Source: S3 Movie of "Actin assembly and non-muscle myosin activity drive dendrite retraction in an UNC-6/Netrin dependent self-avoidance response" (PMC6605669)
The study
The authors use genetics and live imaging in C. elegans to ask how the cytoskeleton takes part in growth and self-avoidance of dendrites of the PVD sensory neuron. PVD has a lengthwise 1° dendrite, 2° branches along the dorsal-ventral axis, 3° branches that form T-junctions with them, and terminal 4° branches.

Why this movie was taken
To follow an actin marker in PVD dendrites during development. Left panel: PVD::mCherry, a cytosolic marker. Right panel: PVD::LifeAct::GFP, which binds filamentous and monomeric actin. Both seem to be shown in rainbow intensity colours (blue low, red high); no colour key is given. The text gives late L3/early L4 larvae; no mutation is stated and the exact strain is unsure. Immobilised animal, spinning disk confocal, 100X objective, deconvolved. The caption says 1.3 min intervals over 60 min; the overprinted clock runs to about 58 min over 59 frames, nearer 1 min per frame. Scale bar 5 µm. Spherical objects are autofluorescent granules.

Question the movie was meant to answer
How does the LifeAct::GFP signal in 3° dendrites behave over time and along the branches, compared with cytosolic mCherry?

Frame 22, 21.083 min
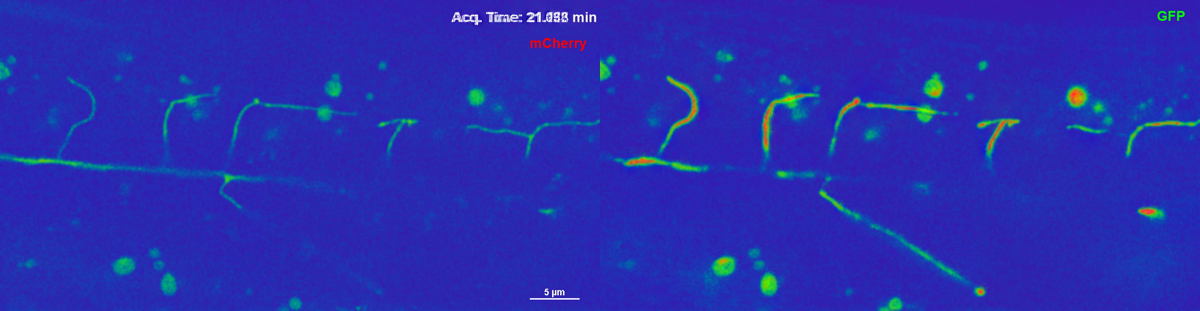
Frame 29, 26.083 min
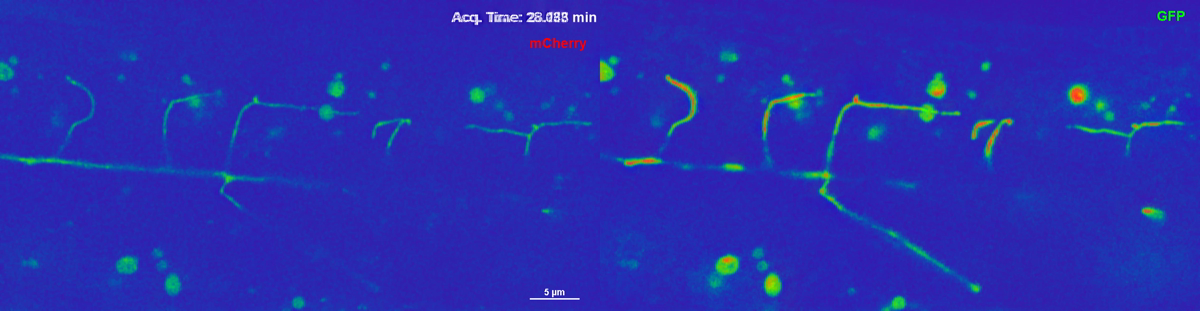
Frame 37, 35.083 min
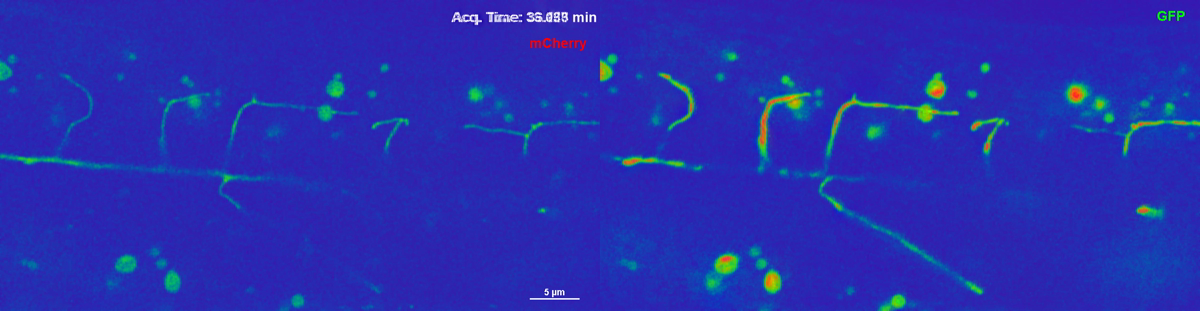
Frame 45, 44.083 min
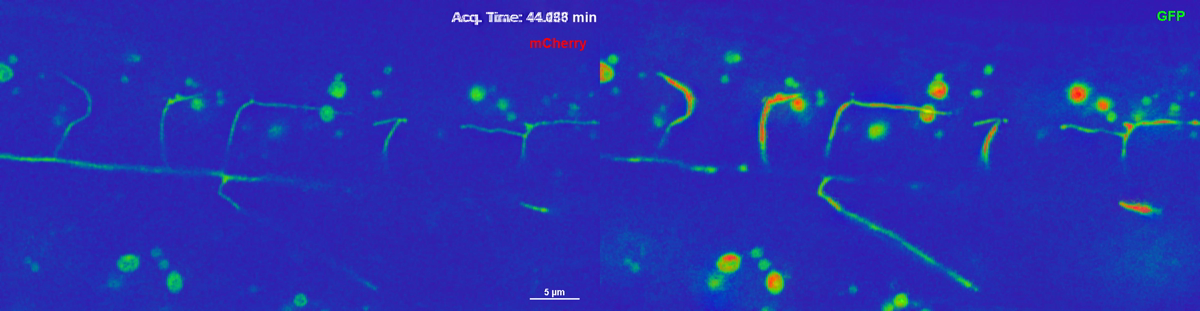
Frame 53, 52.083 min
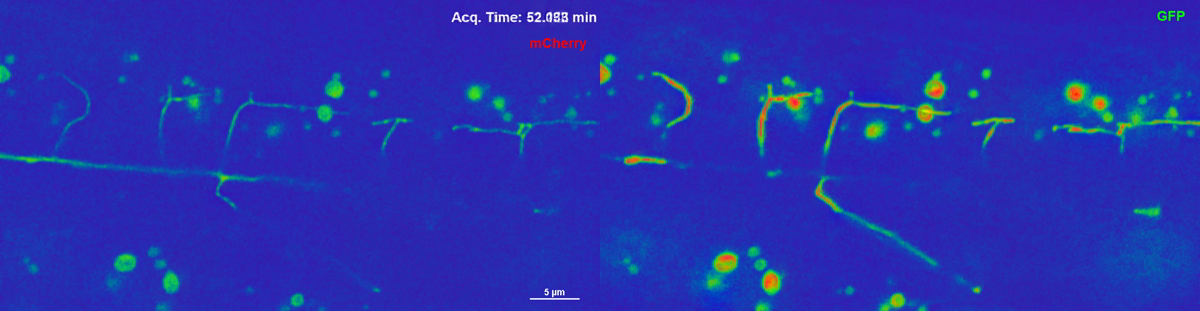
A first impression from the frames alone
Actin domains in one 1° dendrite shift in opposite directions toward the same branch base. Seen: the domain at the oblique-process junction (frames 29-30) breaks into patches, and the remaining signal lies progressively nearer the L-shaped branch base by frames 39-42, a displacement of roughly 4 µm relative to that base. From about frames 40-45 a patch on the other side moves toward the same base. Note 7 followed only the second movement. Inference: opposed directions in one dendrite argue against one bulk flow or stage drift. Staggered assembly and disassembly, or selective loss of one of two patches, may create apparent motion. Fly dendrites are known to contain bidirectional actin blobs.

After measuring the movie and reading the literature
Apparent converging actin patches are mostly independent blinking
In one worm sensory dendrite, actin-marker patches seem to close in on a branch from both sides, but on one side two separate patches fade at different times, and on the other one patch shifts about 2 µm and stops some 5 µm short.

The tests that would settle mechanism (photoconversion, faster imaging, a second animal) cannot be run on this movie, and everything below is one dendrite in one animal.

The 1° dendrite of PVD is a thin shaft from which 2° branches rise. Its LifeAct::GFP signal is broken into bright patches while cytosolic mCherry is far steadier. The first reader saw signal on both sides of one branch base shift toward it.

I rebuilt intensity from the rainbow colours, corrected drift and made a kymograph. Branch bases stay fixed, so position changes relative to them are not drift.

On the right the redistribution exists: the dominant peak goes from x≈217 to 174 between frames 30 and 39, about 4.4 µm, though the centroid moves only about 2.5 µm by frame 42. Nothing travels that path. Two patches coexist in 8 of 8 frames from 30 to 37, and a two-patch fit is favoured in all eight, weakly in one. The patch near the junction fades in place, 0.51 to 0.13, while mCherry there stays about 0.2. A single gliding patch, planted, was detected in 15 of 15 tests; the real segment showed no bias.

On the left a patch does shift, about 2.3 µm in 4 min, partly by lengthening, then stops about 5 µm short. The lag test did not detect this event (p 0.29-0.99), so its motion rests on tracking alone. At one frame per minute, transport and serial assembly look alike.

Over the whole movie 13 of 16 tracks of at least four frames are still. Three move: two toward the L base, one away, none overlapping in time. The earlier one, frames 8-25, drifts 2.4 µm toward the base on the right side and counts against pure blinking. A preferred assembly zone beside the base, which I had considered, failed: neighbouring stretches are lit as often. GFP and mCherry changes correlate at 0.43-0.50, so swelling, focus or bleed-through adds something.

The other LifeAct movie has no usable 1° dendrite.

The paper already reports strong LifeAct fluctuation in this movie and likens it to fly actin blobs; the figures I opened show static actin, growing tips or 3° contacts, not 1° patch motion. Fly blobs move both ways and sometimes meet at future branch sites; PVD has actin-rich swellings before branching. Dynamic patches here are a further case of a known kind. Coordinated convergence on a branch base is not supported.

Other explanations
1. Two patches propagating toward one base. For: left patch advances; 2 of 3 moving tracks go toward the L base. Against: in the named window the right patch stays in place; no two opposed moving tracks overlap in time (f8-25, f40-44, f47-51); the third moves away; the left stops ~5 µm short. About 7%.
2. Drift or stretch. Against: landmarks fixed after correction. Under 3%.
3. Focus, swelling or bleed-through. For: channel changes correlate 0.43-0.50; the right end of the dendrite leaves focus. Against: GFP box 205-222 falls about 4-fold while mCherry stays 0.19-0.24. About 5% as main cause.
4. Bleaching or colour saturation. Against: patches reappear; opposite trends in one frame; right-hand patches mostly below red. Under 3%. The uncalibrated colour scale makes amplitudes ordinal only.
5. One bulk flow. Against: no common shift.

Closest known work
PMC6168249 (opened, passages), nearest: Drosophila class IV da 'actin blobs', 1-6 µm, moving both ways at 1.4 µm/min, splitting, stalling at future branch sites; in 18.2% of prelocalised cases two blobs approach and stall together. Same: short dynamic LifeAct patches in dendrite shafts. Differs: fly, seconds sampling, future branch sites; here most patches are still and convergence is not upheld. Left as new: only that patches in the PVD 1° shaft, at ~1 min sampling, are mostly stationary (13 of 16 tracks, one dendrite).
PMC8290545 (opened, passages): LifeAct-rich swellings in PVD before branching, likened to actin blobs; no 1° patch motion in the passages read.
PMC9524629 (opened, passages): PVD F-actin in growth cones, Lifeact 2°/1° ratio; no patch motion found there.
PMC6370339, PMC6669925 (search hits only): PVD F-actin localisation; actin patches in dendritic shafts.

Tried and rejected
Frozen or repeated frames: none, differences 4.0-5.1. Drift. Directional lag test: no bias, planted controls found, but it also missed the left event. mCherry control: partial co-fluctuation. Preferred zone beside the L base: came out against. S4 as replicate: no usable 1° dendrite. Searches for C. elegans axonal actin patches: nothing closer.

